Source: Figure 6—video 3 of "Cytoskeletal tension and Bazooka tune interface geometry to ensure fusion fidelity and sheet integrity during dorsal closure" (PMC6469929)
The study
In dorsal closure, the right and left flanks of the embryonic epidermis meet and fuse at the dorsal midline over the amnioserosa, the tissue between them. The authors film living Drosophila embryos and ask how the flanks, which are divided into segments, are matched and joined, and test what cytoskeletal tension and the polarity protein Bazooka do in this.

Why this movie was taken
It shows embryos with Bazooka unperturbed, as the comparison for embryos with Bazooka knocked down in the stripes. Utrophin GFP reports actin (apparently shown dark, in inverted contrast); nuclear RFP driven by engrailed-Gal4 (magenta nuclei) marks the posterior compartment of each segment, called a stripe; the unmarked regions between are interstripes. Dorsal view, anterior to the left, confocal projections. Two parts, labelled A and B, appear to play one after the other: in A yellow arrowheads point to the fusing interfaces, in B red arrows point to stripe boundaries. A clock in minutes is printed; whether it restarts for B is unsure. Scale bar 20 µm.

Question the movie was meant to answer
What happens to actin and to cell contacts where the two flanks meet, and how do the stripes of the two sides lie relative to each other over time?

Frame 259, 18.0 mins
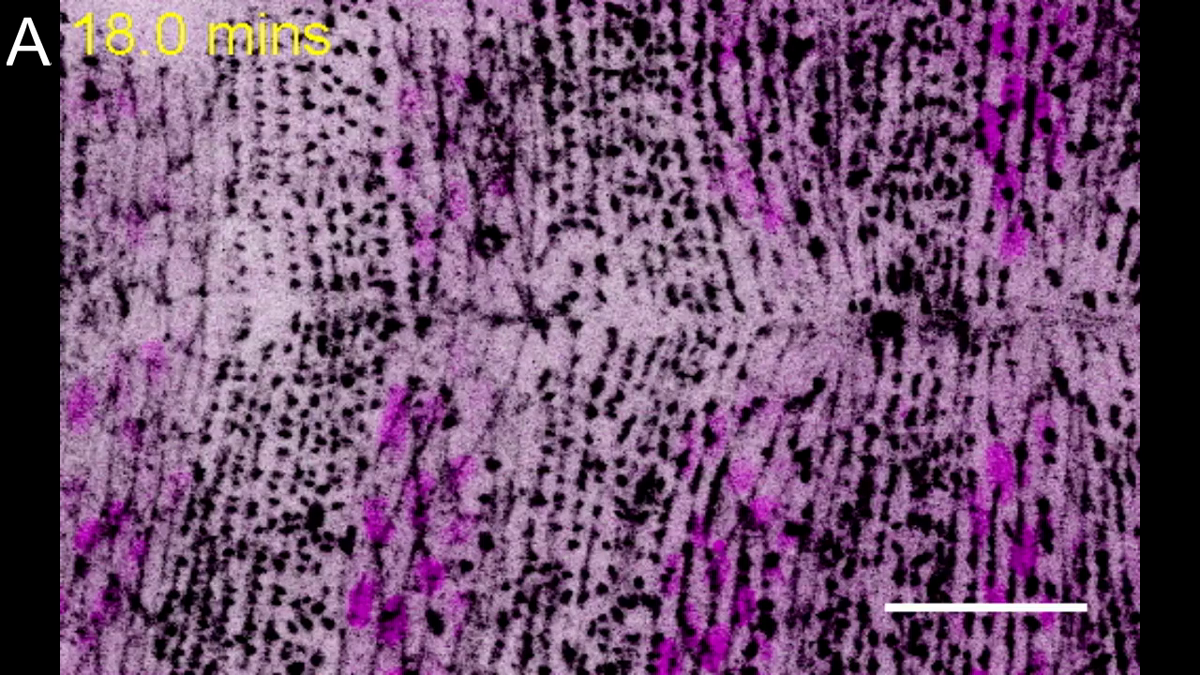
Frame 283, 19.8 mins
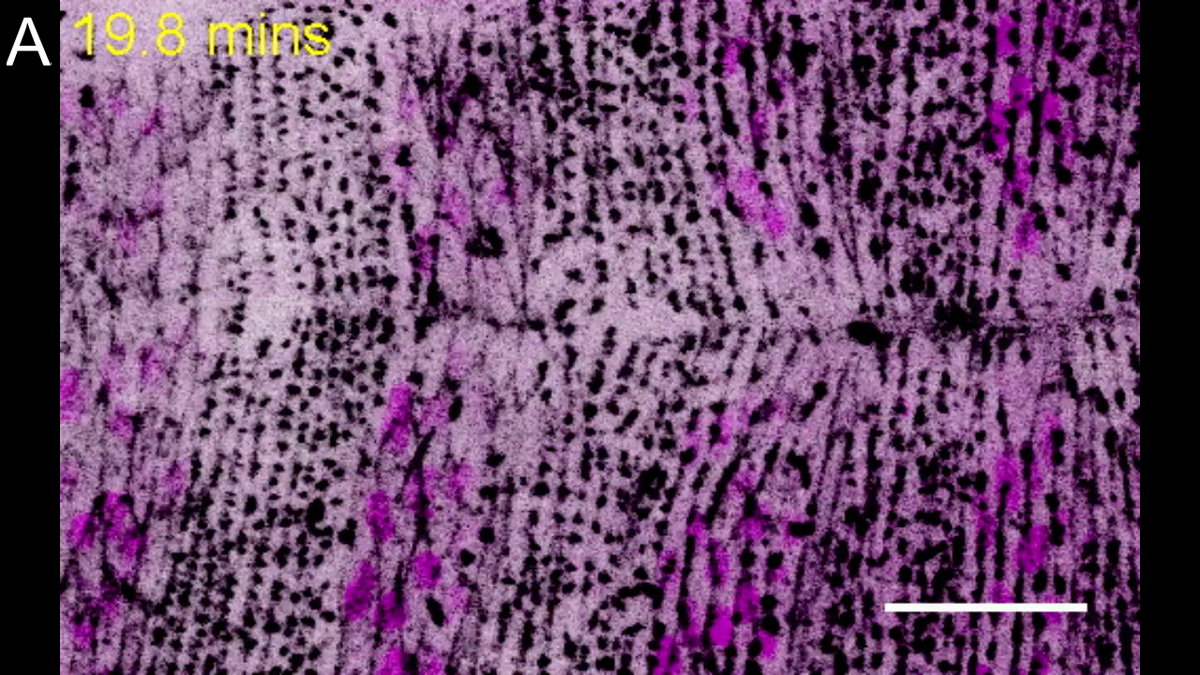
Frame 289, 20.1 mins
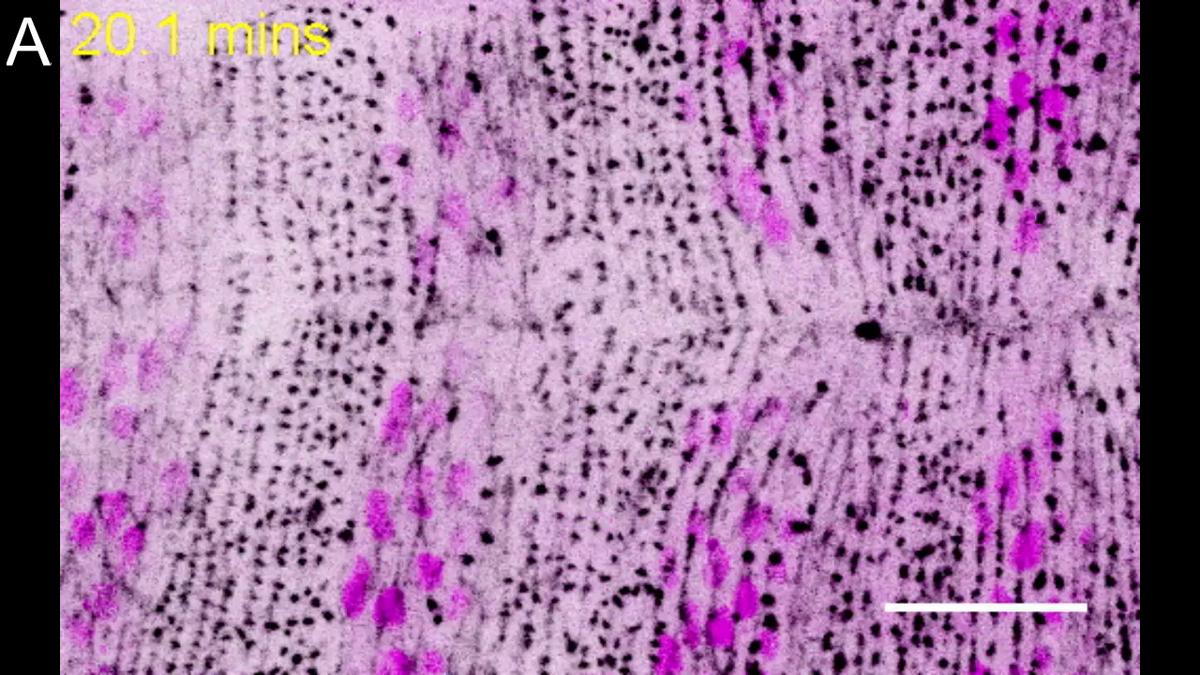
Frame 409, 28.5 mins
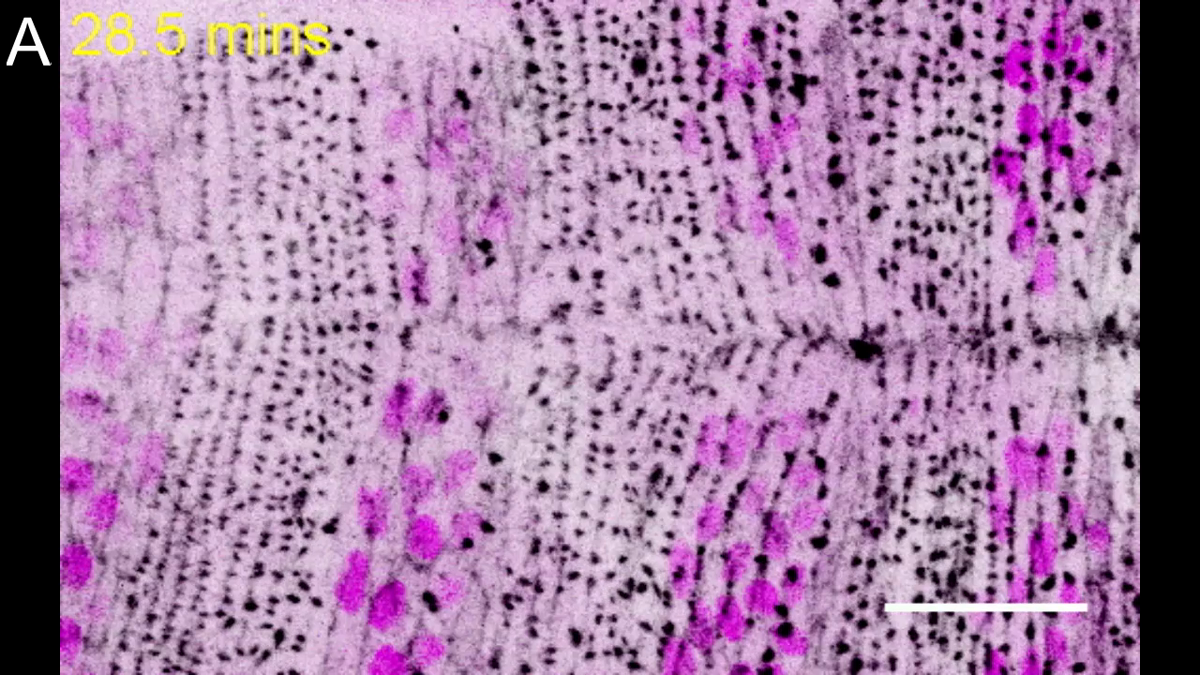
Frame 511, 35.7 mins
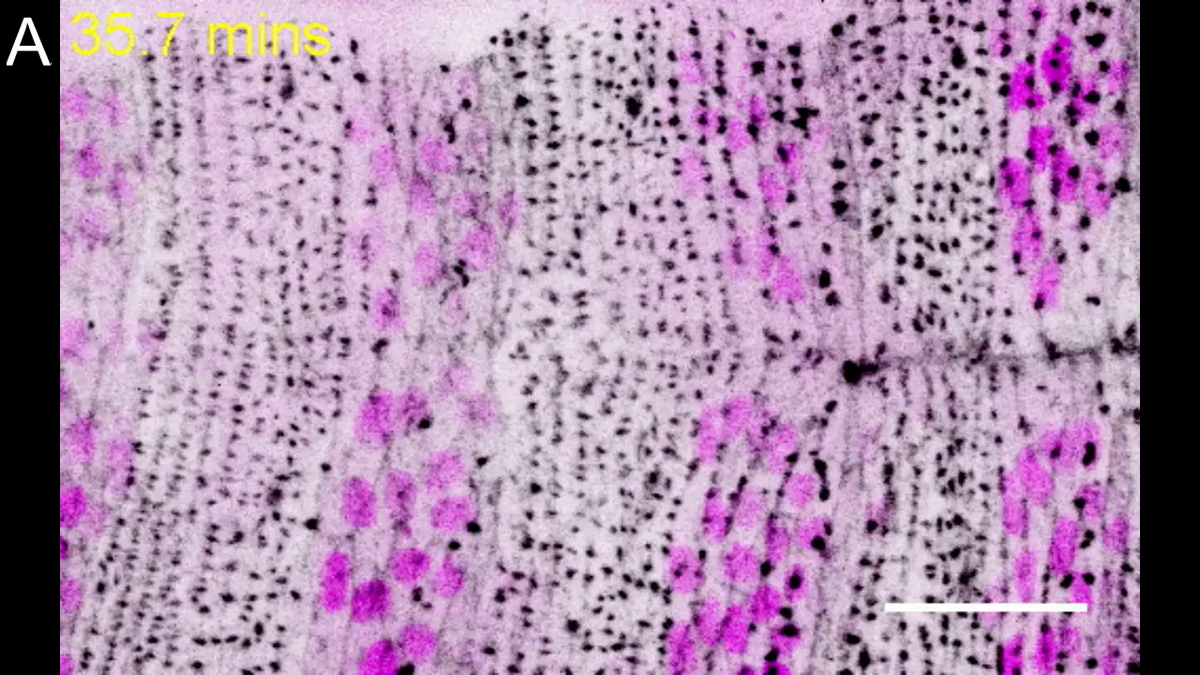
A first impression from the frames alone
Last seam actin clumps recur at the posterior edge of engrailed stripes, so clearing may be segmentally patterned. Seen: residual Utrophin-GFP does not simply grade with contact age. In B, tufts persist behind the first and second stripes, the latter to 29.7 min, where puncta-poor bands of long thin contacts meet the seam. In A, actin lingers behind the second stripe, and the compact focus settles behind the third, where upper-flank contacts funnel into it. Known: the posterior edge of an engrailed stripe is the segment border, where grooves form. Inference: segment-border cells may keep tension or actin at the seam longer than their neighbours, making local pinning points. Caution: B also has an actin-rich point at the anterior edge of the second stripe, and only a few segments are visible.

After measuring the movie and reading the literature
Actin leaves the dorsal seam unevenly
After the two sides of a fly embryo's skin join along the back, actin along the join does not fade in simple order of age; three of six engrailed-stripe rear edges examined in two control embryos kept a clear patch just behind them, but patches also lie elsewhere.

When the two epidermal flanks meet, the actin cable at the join is dismantled as contacts interlock. The source paper pools this clearing by contact geometry. The question here is whether the last remnants recur behind engrailed stripes.

Several needed tests could not be made: contact time at each position, a chance test of tuft positions, depth, tension and Enabled. The cause is therefore untested.

What is seen is mixed. Six stripe rear edges are scorable in the two control embryos, and a discrete tuft lies just behind three. In part B, signal behind stripe 2 falls from 119 to 60, against 68 to 15 inside the stripe and 83 to 22 in the next interstripe. A weaker patch behind stripe 1 falls from 74 to 29 and no longer stands out at the end. In part A, the patch behind stripe 2 only slightly exceeds the younger stretch before the splice (65 against 53), but clearly exceeds its posterior neighbour afterwards (45 to 29, against 6 to 2).

Much counts against a rule. A stripe 1 and B stripe 3 have no posterior tuft. At least four patches lie elsewhere, including the anterior edge of B stripe 2 and an interstripe patch in A as strong as the one behind stripe 2. Some A stretches brighten with time. The black focus behind A stripe 3 resembles a blob that travelled with the canthus from frame 105, so it is probably a cell or debris and is excluded.

The firmer point is that age alone does not order the signal. In all three unperturbed Utrophin embryos measured, some stretch on the older side is brighter than one on the younger side. It is clearest in Figure 2-video 2, where an older patch reads about 50, the younger stretch 0-11 and the next patch 40-48 at frame 440. That movie has no stripe marker, and age differences were read from zipping direction. In the Baz RNAi movie peaks lie behind two of three stripes, but retention also occurs inside stripes, as the authors report. Myosin and Baz GFP movies do not decide.

Segment-border groove cells are rich in Enabled (PMC2882433), and such grooves meet across the sealed midline (PMC7665897). A border-cell cause is thus plausible, but a fold in projection or stripe-independent patchiness would look alike.

A figure supplement appears to show the same B embryo with residual actin behind two stripes at 36 min, undiscussed in the passages I read. Several figures of unrelated experiments were not opened. What remains new is modest: uneven clearing, with a possible border bias in three of six cases.

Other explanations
Probabilities are for the main cause of the patches and are not exclusive.

1. Time since contact only: fits the overall gradient and bright B stripe 3; does not fit dimmer younger stretches in A, B or Figure 2-video 2. As sole cause 15%.

2. Fold depth: a groove puts more cable or membrane into the projected slices (7-8 slices). Not testable here. 25%.

3. Smooth versus hair-forming cells, not engrailed border identity: Figure 2-video 2 fits by eye; puncta density against late seam signal in B gave Spearman 0.01, which counts against it. 15%.

4. Mixer or intercalating cells prolonging en-face contacts at the border (PMC2882433): cell outlines not resolved, untested. 15%.

5. Uneven clearing with no fixed relation to stripes: fits 3 of 6 edges and at least 4 patches elsewhere. 35%.

6. The black focus in A is a cell or debris carried with the canthus: about 75%.

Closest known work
Nearest: PMC6469929 (source, passages and figures opened): actin clears from the seam as contacts interlock. Left as new: clearing is not ordered by age alone within the seam, with a possible bias to stripe rear edges; a figure supplement shows but does not discuss it.

PMC2882433 (passages opened): groove cells at the segment border are Ena-rich and mixer cells cross there. Same place; no seam-clearing result in the passages read.

PMC7665897 (passages opened): Ena-positive grooves align across the sealed midline, and sealing-border F-actin is described. Differs: no timing of actin loss by segment position in the passages read.

PMC5344535 (passages opened): some leading-edge genes peak at segment boundaries. Expression, not actin clearing.

PMC5964650, PMC6302072 (not opened): actomyosin at early compartment boundaries, a different stage.

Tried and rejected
Part A profiles in a check: seam window too low, discarded. Automatic tracing in A wandered, so hand-placed lines were used in a check, a possible source of bias. Puncta density against seam signal in B: null. RNAi profile used a broad search band that can include puncta. Myosin movie: seam saturated, no stripe marker. Baz GFP: no segmental pattern by eye, no stripe marker. Black focus in A rejected as evidence. No chance test, because peaks were chosen after viewing.

